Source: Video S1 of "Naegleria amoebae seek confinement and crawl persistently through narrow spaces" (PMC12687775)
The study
The authors film the non-pathogenic amoeba Naegleria gruberi (strain NEG-M), a model for N. fowleri, in environments of different geometry, and ask how it crawls in each.

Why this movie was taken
It is part of the description of unconfined cells on glass. Live actin imaging is not possible in Naegleria, so in parts A to C single cells are filmed live by DIC (100x oil), then fixed and stained in place. Phalloidin reports actin polymer and DAPI reports DNA (teal and magenta in the matching figure; colours in the movie may differ). Part D shows two example cells. The parts appear to play one after another, lettered at bottom left; 'Live' marks live footage. Flashing lines are drawn by the authors. In D, B labels a bleb and L a lamellar protrusion. The methods give 2 s per frame for live imaging of the Fig. 1A cells. The printed clock reads 00:00 in the first frame (A) and 00:40 in the last (D), so it is probably not continuous across parts. Scale bars: 10 µm in A and B, 20 µm in the D frame seen.

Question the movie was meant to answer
What kinds of protrusion do unconfined cells make, how do these change over time, and where is actin polymer in relation to them?

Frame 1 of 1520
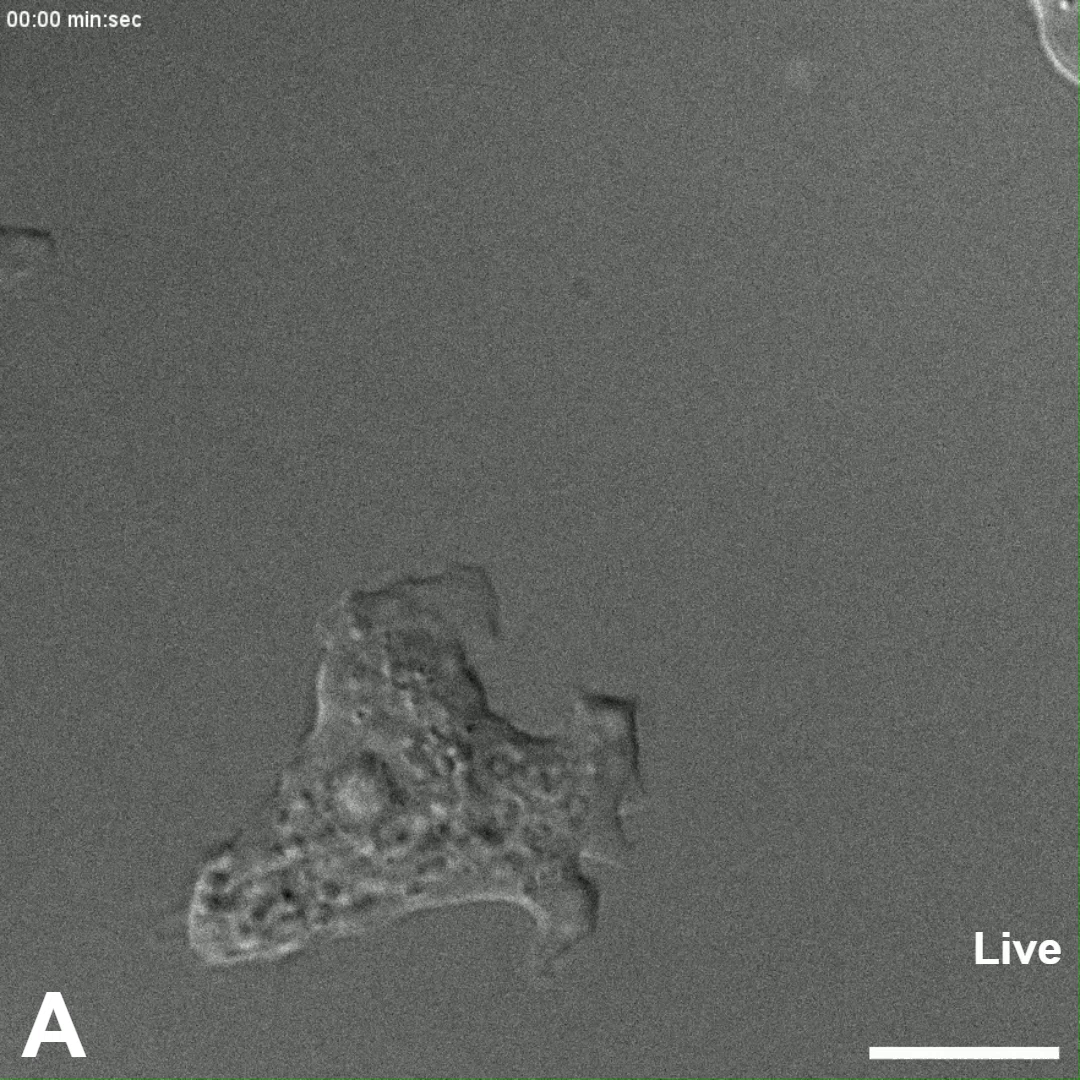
A single Naegleria gruberi amoeba is spread on glass with several thin protrusions out at once, so it does not yet have one dominant front. Other work shows that Naegleria amoebae lack cytoplasmic microtubules (PMC9036621) and crawl mainly with actin-filled pseudopods but can also use blebs; their Myosin 2 can contract actin networks, though its part in either kind of protrusion is untested (PMC12139777). In other cells, branched actin networks push out flat lamellar sheets, while cortical contraction raises internal pressure and drives rounded blebs where membrane separates from cortex. With nothing confining the cell, adhesion and this balance should set its shape. The experiment follows such protrusions live, then fixes the same cell to ask where actin polymer lies.

Here the cell body, roughly 25 µm across, is packed with vesicles and granules, and a smooth round body within it is probably the nucleus with its large nucleolus, though a vacuole is possible. Flat sheets that exclude organelles extend from the upper arm and along the right side, as expected if dense actin meshwork fills them. The margins between arms curve inward, suggesting a cortex under tension between attachment sites. The blunt, granule-filled arm opposite the sheets, with faint threads at its tip, is probably the rear. No clear bleb is visible. DIC shows no actin directly, and one frame cannot tell which sheets are growing or retracting.

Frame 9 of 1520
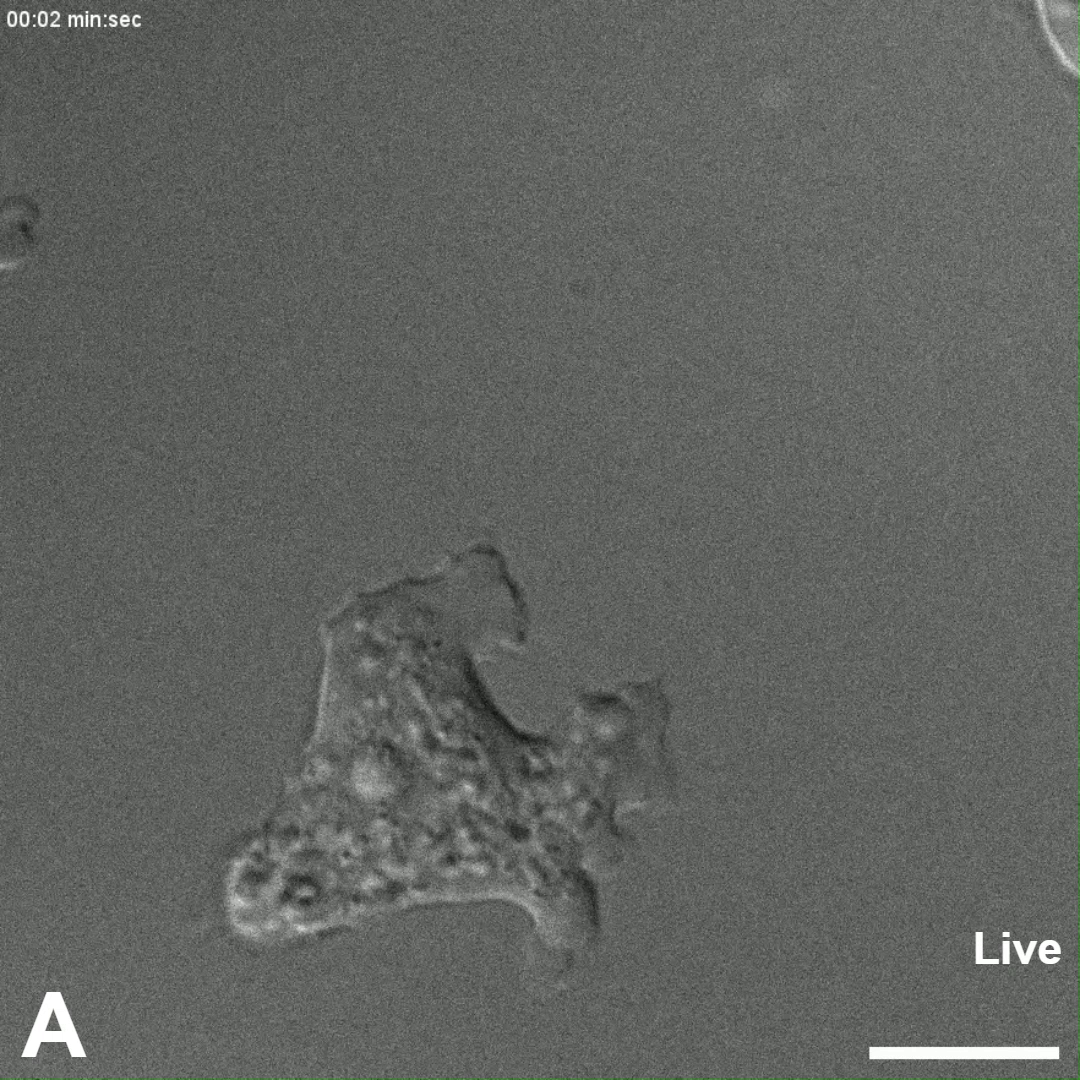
The amoeba is crawling away from its blunt rear arm, which confirms the earlier guess about polarity: in one 2 s step the rear tip pulls in by about 2 µm, while the upper and right sheets each push out by roughly 1.5 µm. That is close to 1 µm/s, in line with the fast crawling reported for Naegleria. Two fronts therefore advance at once, and neither has yet won.

The new margins are thin, angular and free of organelles, which fits branched actin assembling against the membrane better than a bleb, though DIC cannot show the polymer. Granules now fill what was the clear base of the right sheet, so cytoplasm follows close behind the edge. The presumed nucleus moves forward about 1 µm too, probably carried by that flow as the rear contracts.

The concave margin between the two fronts and the lower lobe hardly move. Adhesion may hold the lobe, with a tensed cortex spanning the gap.

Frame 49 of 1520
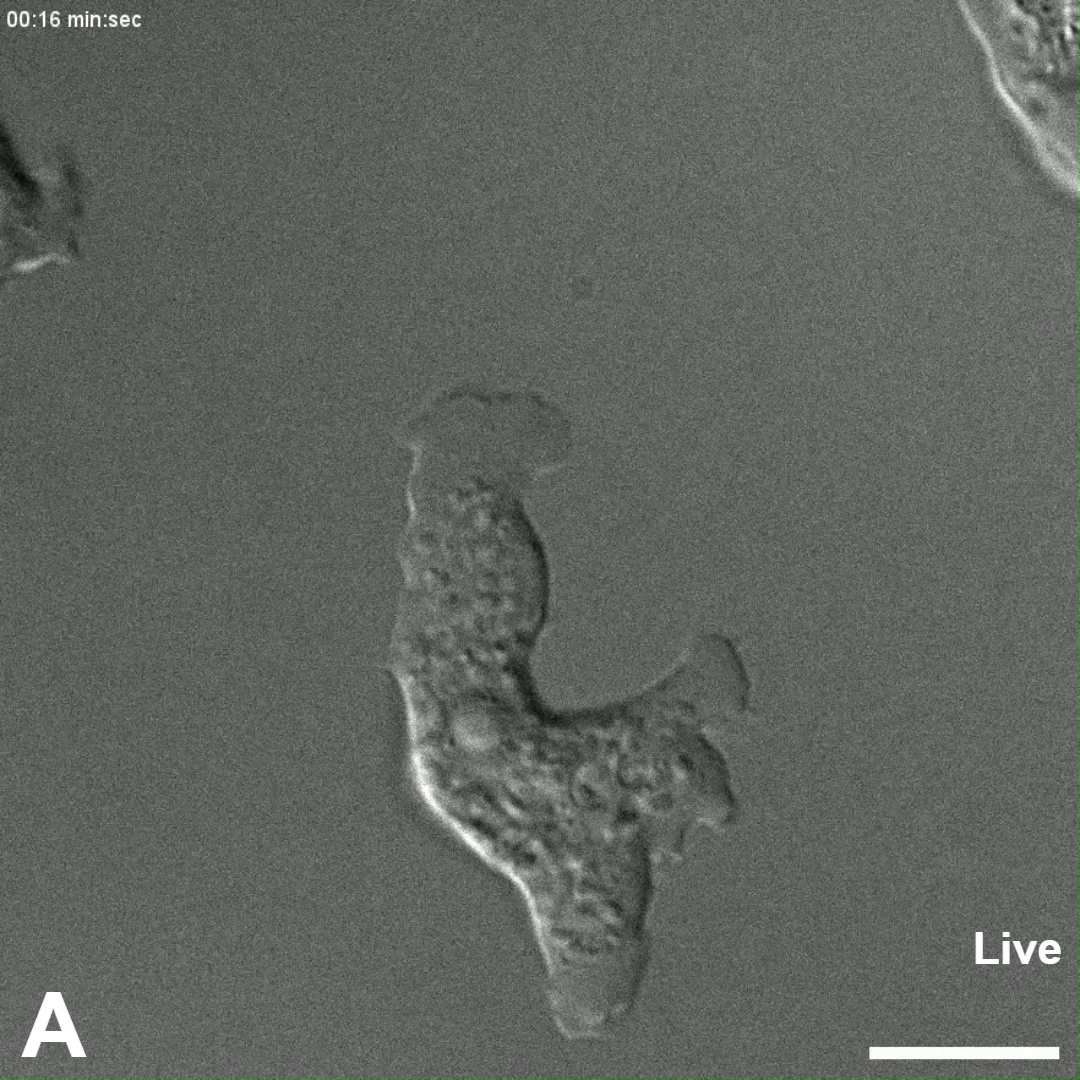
The amoeba has dismantled its old rear and moved that cytoplasm into the remaining arms, so it now stretches between an upper front and an enlarged lower lobe. The blunt rear arm shrinks steadily, then is gone by 12 s, leaving a smooth, taut margin about 12 µm forward, probably a contracting cortex letting go of the glass.

The upper front gains about 8 µm in 14 s and advances faster after 8 s, just as the rear collapses. Granules fill its former clear sheet by 12 s, giving one flank a smooth, convex bulge, while a new thin sheet forms beyond. The bulge could be pressure-driven, but the sheet ahead still looks lamellar. The right front gains most of its ground early, then nearly stalls and becomes ragged, as if losing the competition.

The lower lobe, which I suggested was held still, instead fills with granules and extends about 3 µm. The concave margin barely moves, consistent with anchored flanks. The presumed nucleus shifts about 6 µm without deforming.

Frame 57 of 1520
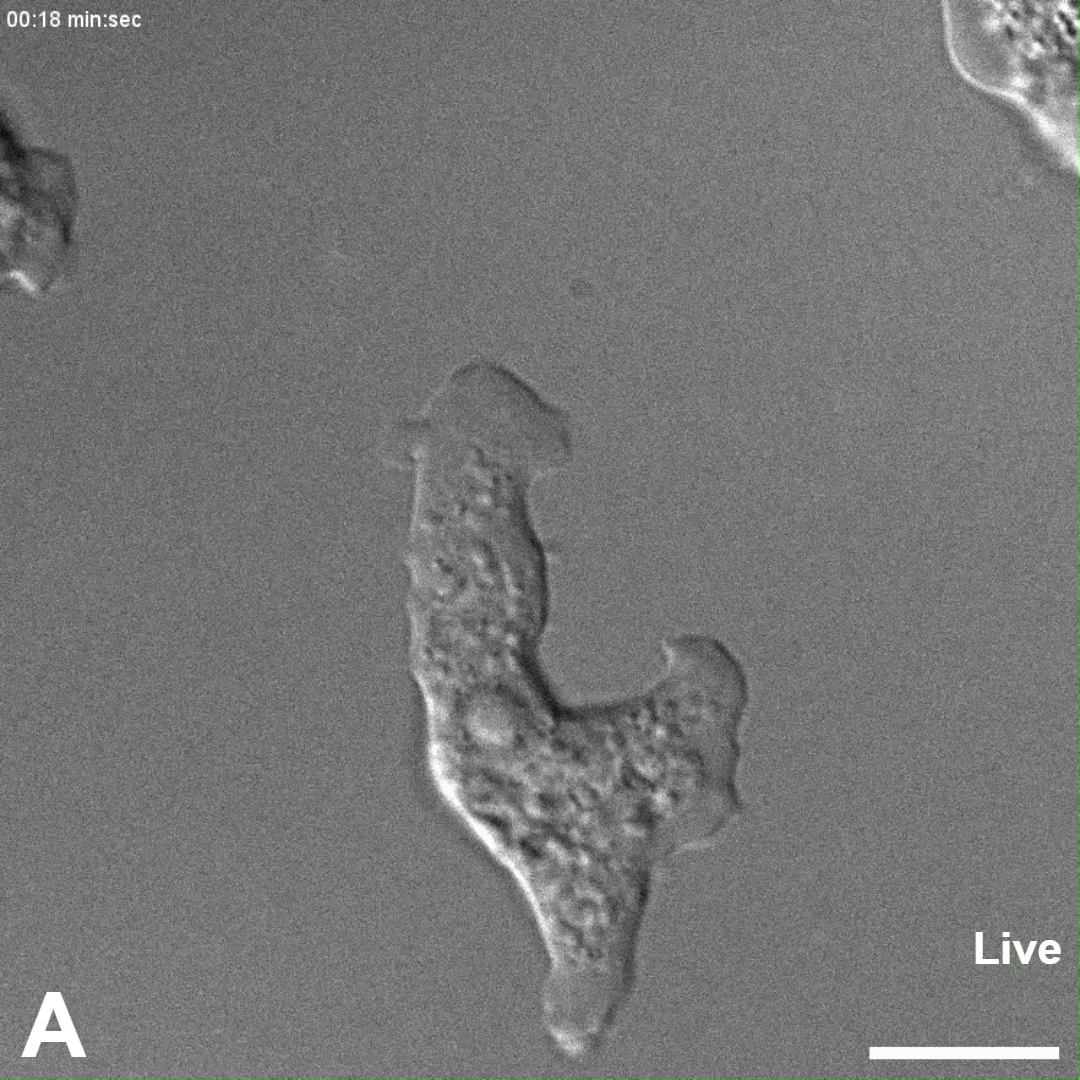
The amoeba now rebuilds its right front instead of abandoning it, so my suggestion that this front was losing the competition was premature. Within one 2 s step, the cleft between its two ragged lobes fills and a nearly continuous clear sheet takes their place. The outermost edge gains almost nothing, so this growth is mainly sideways. Actin assembly has probably restarted in the gap, though DIC cannot distinguish that from neighbouring sheets unfolding or merging.

The upper front still advances, about 1.4 µm, and changes from flat-topped to peaked, so its edge grows fastest at the middle. Granules keep pace behind it. The bulge on the upper arm flattens rather than expands, which weakens the pressure-driven reading.

The smooth trailing flank moves inward about 1 µm and the presumed nucleus shifts similarly, consistent with continued cortical contraction. The lower lobe lengthens about 1 µm but narrows; whether it is a third front or a new tail is unclear.

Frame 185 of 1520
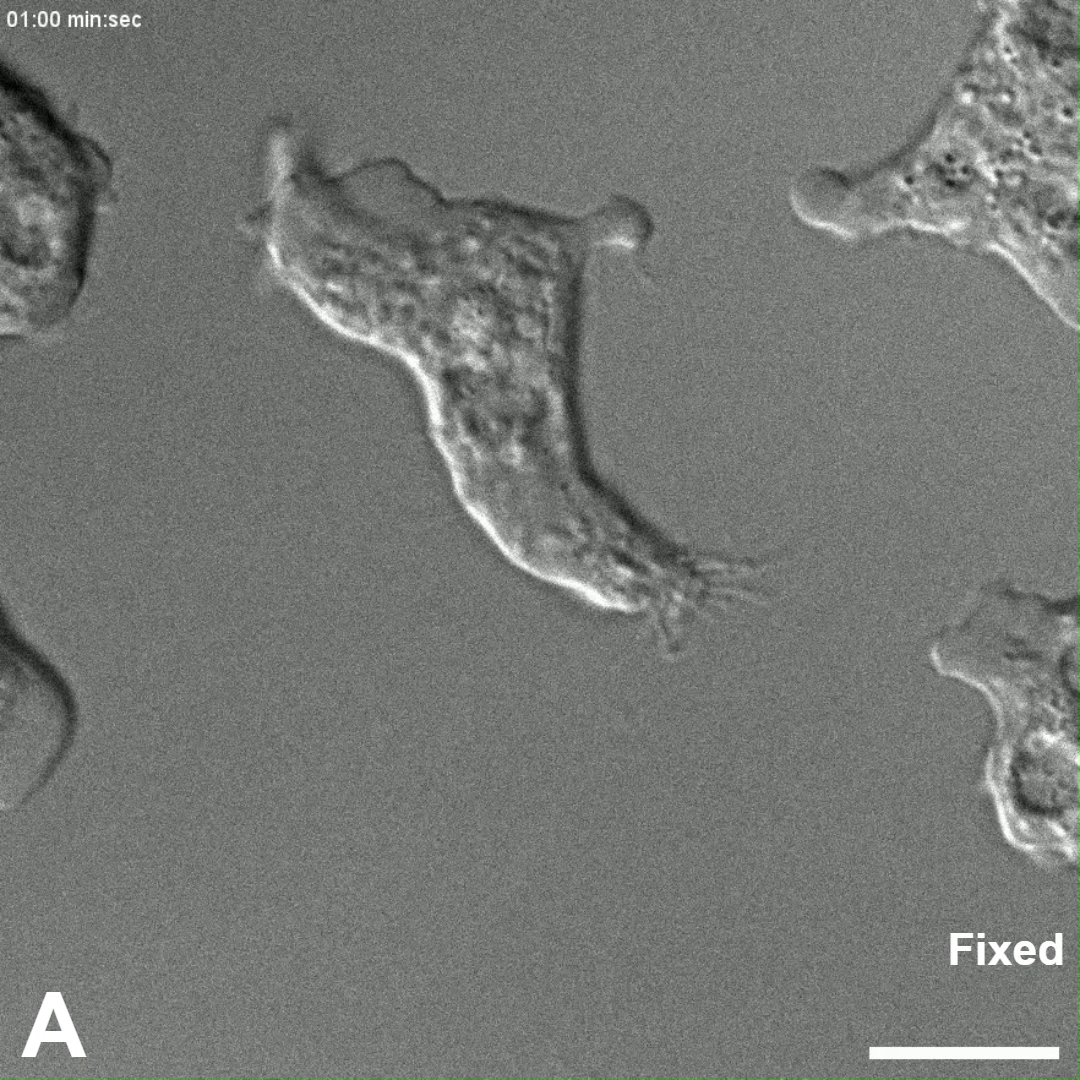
The amoeba resolves its competing fronts into one axis, with the upper arm leading and the right front becoming the tail. The lower lobe tapers and is gone by 30 s, leaving a thread, so it was another transient rear. My reversal about the right front was only half right: it gains about 7 µm up to 46 s, then collapses by 54 s into a narrow end trailing fine threads, probably retraction fibres where membrane remains stuck to the glass.

The presumed nucleus was already travelling up the upper arm at about 0.5 µm/s before that collapse, so cytoplasm committed to this direction first. The upper front forks by 28 s, and clear cytoplasm later spans its branches.

Smooth, rounded clear caps appear on the right front at 40 s and on one upper branch at 46 s, possibly blebs. That branch then thins, and by 56 to 58 s it ends in a rounded knob while the cell is still labelled live; a neighbour narrows to a similar tip. The knob is therefore more likely a withdrawing branch end or small bleb than fixative damage, unless fixative arrived before the "Fixed" label at 01:00. Actin remains unseen.

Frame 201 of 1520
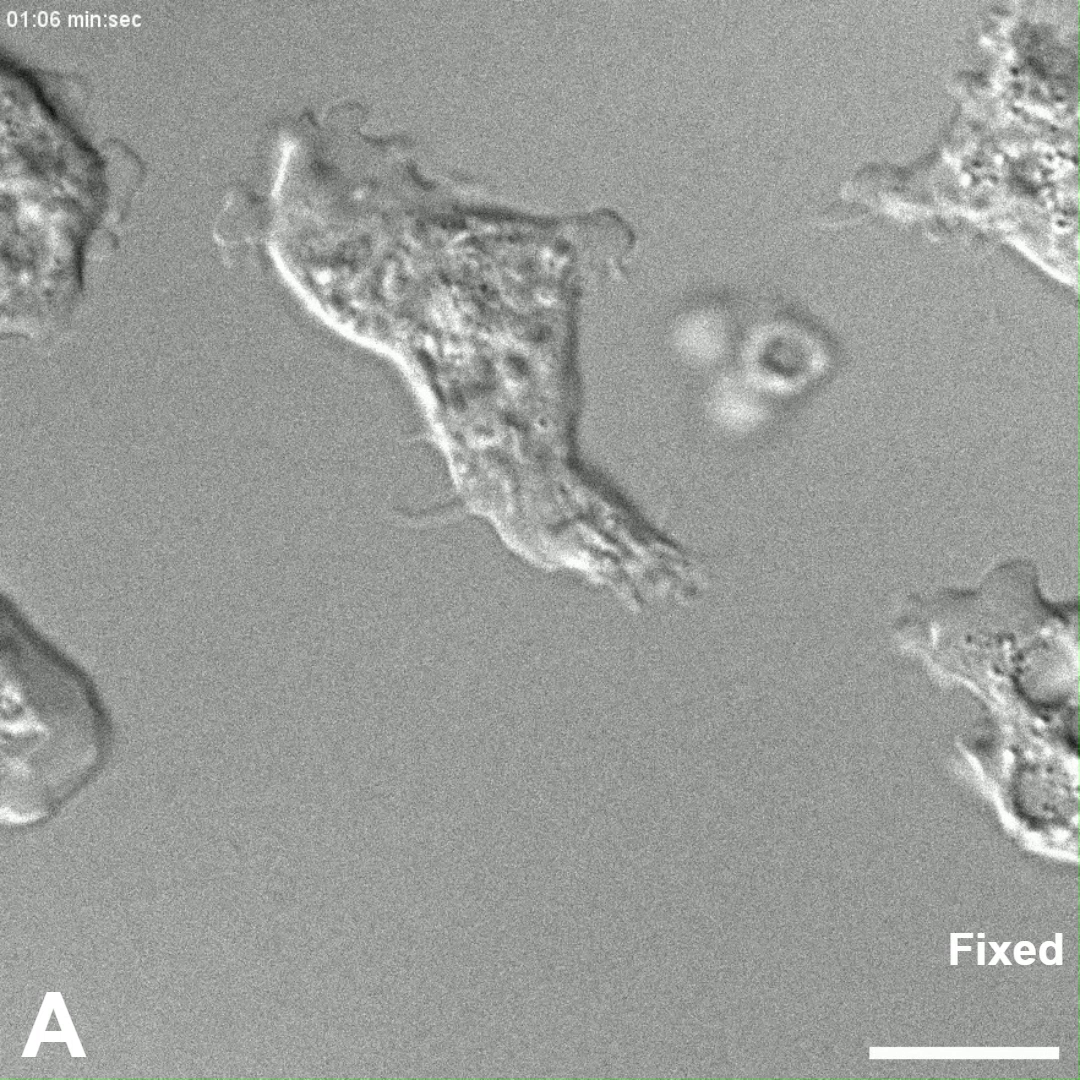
The amoeba is being arrested rather than crawling. Its overall shape and concave flanks hold almost still while its thin edges keep changing, so the "Fixed" label at 01:00 probably marks addition of fixative, not completed arrest, and these edge changes should not be read as normal protrusion. By 01:04 most of the remodelling is over.

The rounded tip knob loses contrast and becomes frayed along its lower rim by 01:02, and the neighbour's knob shrinks too. Both probably lost internal pressure or membrane support; that suits bleb-like swellings but does not prove them. The upper clear sheet survives with a scalloped rim, perhaps because an actin meshwork supports it, and a thin loop spreads nearly 2 µm from the adjoining margin.

The tail's threads shorten and its end becomes ridged and finger-like, probably as residual tension gathers or detaches the retraction fibres. A new thread, about 3 µm long, stands out from one flank at 01:02 where none was visible at 01:00, so fixation probably exposed or extruded it. The two lower neighbours also spread by about 2 µm. Phalloidin is still needed to test where actin lies.

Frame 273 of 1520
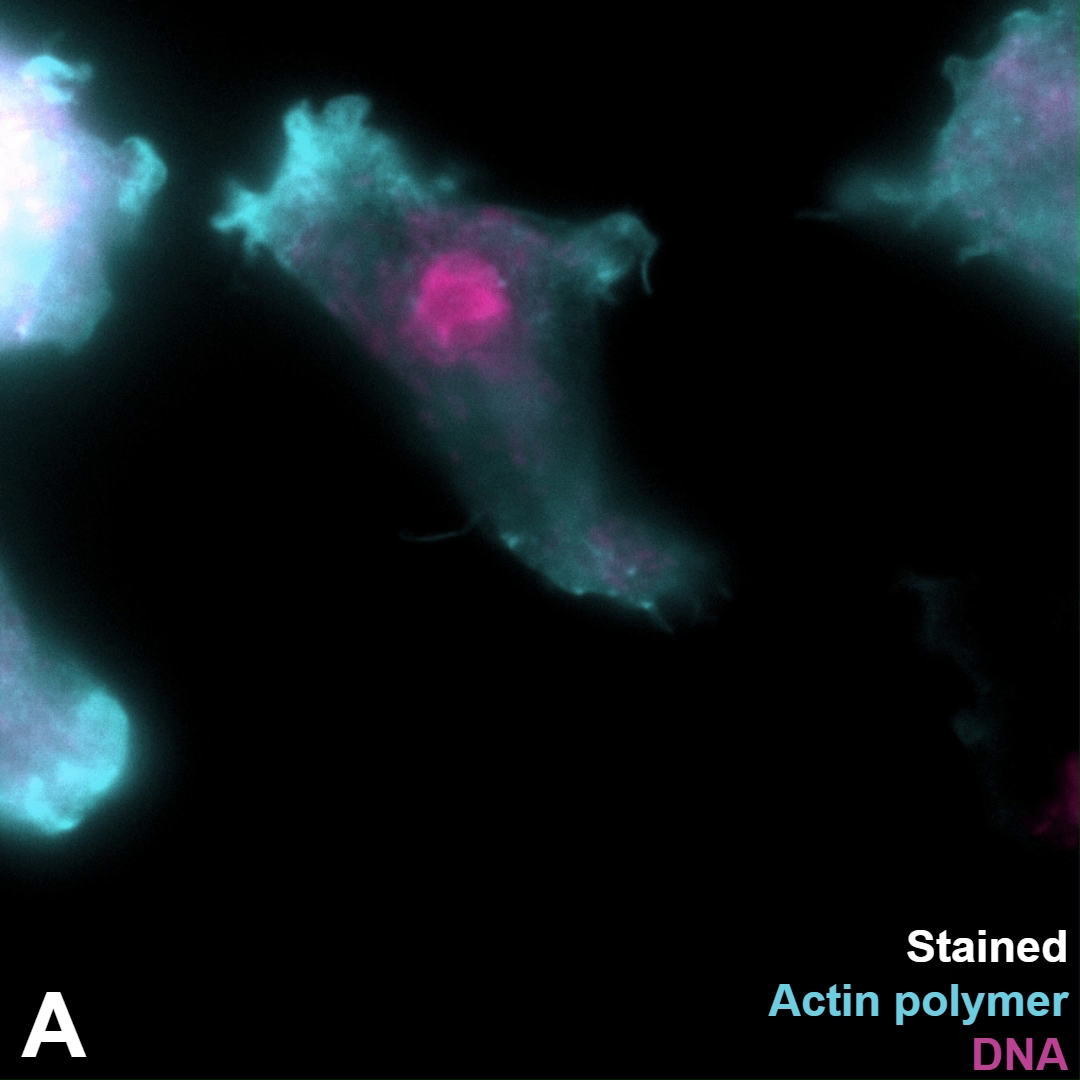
Phalloidin now shows that the amoeba kept its densest actin polymer in the front that won: signal in the clear upper sheet and its ragged margin is about three times that in the granule-filled body. This supports a lamella filled with actin meshwork, probably Arp2/3-branched, though phalloidin does not reveal filament architecture or nucleator. The frayed front knob and the neighbour's loop also contain actin, weakening my pressure-only bleb reading; a bleb that had rebuilt its cortex would stain too.

The tail carries only body-level signal plus edge puncta, possibly adhesion remnants. The flank thread that appeared during fixation contains actin near its base, but because it arose then it is weak evidence for a retraction fibre. The concave flanks show no strong cable, so any contractile cortex there is thin or masked by out-of-focus signal.

DAPI places the nucleus behind the front, as inferred; the fainter surrounding signal is probably mitochondrial DNA. Before staining, the fixed cell's flanks had straightened and its surface wrinkled, and the flank thread had lengthened, so fixation was not perfectly faithful. The lower-right neighbour is nearly missing, probably lost or damaged in processing.

